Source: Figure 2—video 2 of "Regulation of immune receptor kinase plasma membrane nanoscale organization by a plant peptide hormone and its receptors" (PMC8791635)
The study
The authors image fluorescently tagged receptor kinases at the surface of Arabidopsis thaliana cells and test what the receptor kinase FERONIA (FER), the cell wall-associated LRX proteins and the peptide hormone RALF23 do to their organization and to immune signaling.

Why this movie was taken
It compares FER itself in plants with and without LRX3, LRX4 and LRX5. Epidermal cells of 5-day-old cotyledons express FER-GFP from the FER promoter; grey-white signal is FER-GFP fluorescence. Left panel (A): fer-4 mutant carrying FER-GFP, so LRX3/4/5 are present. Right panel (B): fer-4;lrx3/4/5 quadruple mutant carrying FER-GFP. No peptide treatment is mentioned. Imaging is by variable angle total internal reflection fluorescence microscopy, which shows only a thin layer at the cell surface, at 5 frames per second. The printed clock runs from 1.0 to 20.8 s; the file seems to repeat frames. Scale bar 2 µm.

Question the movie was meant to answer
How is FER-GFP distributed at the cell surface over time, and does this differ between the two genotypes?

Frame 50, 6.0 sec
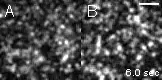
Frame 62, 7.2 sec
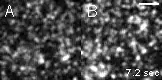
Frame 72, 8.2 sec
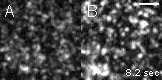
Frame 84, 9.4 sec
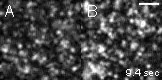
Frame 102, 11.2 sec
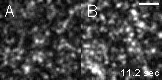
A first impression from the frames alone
One oblique axis is repeatedly occupied by FER-GFP for about 7 s without LRX3/4/5, alternating between line, separate foci and line. Seen: at 6.0 s several foci lie along this axis. At 6.6 s they form a continuous bar. From about 7.8 to 8.8 s two compact accumulations sit near it, at 11.2 s three foci line up along it, at 11.6 s it is again a bright line, and at 13.0 s a faint line still follows nearly the same path after the large accumulation has gone. The notes treated these as separate bars and foci and described kept-path strands mainly where LRX3/4/5 are present. Inference: FER may repeatedly decorate or travel under one fixed linear track, such as an actin bundle, a microtubule, an ER strand or a wall-fixed line, with the long-lived accumulation a node on it. A mutant strand lasting this long would mean such tracks do not need LRX3/4/5. Because the field is dense, some of the alignment could be chance.

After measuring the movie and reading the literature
Lasting receptor spot with shifting neighbours, track unproven
In one mutant plant cell a bright receptor spot lasted about five seconds with signal beside it pointing in three successive directions, which fits changing neighbours better than one fixed track, though the site is somewhat more line-like than chance usually gives.

First, what could not be tested or came out against me. There is one site in one mutant cell, no second FER movie, and no actin, microtubule or ER marker. In the 6-13 s average the site is the strongest ridge of its panel, matched by 6 of 143 surrogate movies; its signal stays in one 50° sector in 92% of images, matched by 6 of 286 surrogate foci. A compromise axis passes a lenient line test in 30 to 35 of 36 images, reached by 7-8% of surrogates. The site is therefore mildly unusual, and I withdraw the claim that chance covers it comfortably.

What is seen: FERONIA lies in the membrane as crowded spots, about one per µm². One spot persists from 6.6 to 11.6 s, 3.4-4.6 SD above the panel mean. Signal beside it, with the spot itself excluded, lies at 45° until 7.2 s, 20° until 10.6 s, and 55° afterwards. It is an unbroken bar in 19 of 36 images, including all 9 from 6.0 to 7.6 s, and shows a separate second spot in 22 of 36. The trace at 13.0 s is too weak to count.

Is there one fixed track? The direction changes shift the tip by about 0.6 µm, more than the blur, and signals at 20° and 60° alternate (r = -0.72). None of 240 fixed lines added to these movies alternated that way; but the two angles were picked after seeing the data, and simple scatter of direction does not rule out a fixed line, since 25 to 48 of 80 injected lines per strength scattered as much. A single fixed track is thus disfavoured, not excluded (about 13%).

The explanation I favour, at about 60%, is a lasting focus with changing neighbours merged by blur. A strand or chain that re-orients around a stable junction is the main rival (about 20%). Cause is untested in both.

Nothing here concerns LRX3/4/5. The cell that has them contains an equally persistent 1.4 µm axis (35/36) and as many short bars, though its longest axes and averaged ridge are weaker (27 v 30; 1.74 v 1.92).

The source paper reports that FER-GFP "transiently accumulated in dynamic foci, independently of LRX3/4/5", and its figure shows spots, chains and bars in both genotypes. The nearest outside result is pearl-chain alignment of FLS2 and BRI1 clusters, often over actin. What would be new is a FER chain turning around a stable focus; one event does not establish that.

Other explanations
1. Flexible or re-routed FER-GFP-bearing strand (ER, endomembrane tubule or actin-linked chain) around a stable junction. For: stable focus, stepwise arm directions within one sector, unbroken bar in 9/9 images at 6.0-7.6 s, averaged ridge 4%, sector 2%. Against: separate peaks in 22/36 images; no marker. About 20%.
2. One fixed linear track (actin, microtubule, wall line). For: compromise axis 35/36 images, strongest averaged ridge in B, and direction scatter within what many injected lines give. Against: r -0.72 in 0 of 240 injected lines; direction change exceeds blur. About 13%.
3. Drift: focus wanders about 0.5-0.6 µm while its neighbour changes direction; about 2%.
4. Processing/compression: rolling-ball subtraction and smoothing can join or sharpen spots; contributory, sole cause about 5%.
5. An LRX3/4/5 effect: a separate question, untestable with one cell each; long-lived sites 17 in B v 16 in A.

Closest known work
PMC8791635 (source; passages read; figures): FER-GFP in transient dynamic foci in both genotypes. Same data; left over is one focus lasting at least 5 s with a directional neighbourhood, N = 1.
PMC5383397 (Bücherl 2017, passages opened), nearest pattern: FLS2 and BRI1 clusters "often aligned in pearl chain-like structures" often coinciding with actin. Differs: other receptors, with cytoskeleton markers, rather immobile clusters. Left as new if true: a FER chain changing direction around a stable focus.
PMC6601011 (passages opened): cytoskeleton and wall affect FLS2 mobility; no FER.
PMC11532908 (passages opened): FER proximity partners; no imaging on tracks in those passages.
PMC7410848 (abstract only): TMK1 nanoclusters and microtubules.

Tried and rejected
Withdrawn after rechecking: my earlier statements that the average holds no line (its ridge is the strongest in B), that an unbroken bar is present in only a few images (19/36), that 53% versus 82% of images near one angle separates the site from a fixed line (it does not), and that chance accounts for it comfortably (surrogates 2-8%).
Not runnable: cytoskeleton or ER co-imaging, drug treatment, a second FER-GFP cell per genotype.
Limits: the occupancy test found injected lines in only 1, 9 and 21 of 36 images at 0.5, 1.0 and 1.5 SD, so it is weak on faint tracks. Injected lines have one arm and smooth brightness changes; a fixed line with competing neighbours was not modelled beyond the real background. Surrogates keep spectrum and grey levels, not cluster shapes. The comparison of arms across natural sites is weak: sites in A exceed the claim, but some lie near edges or labels.

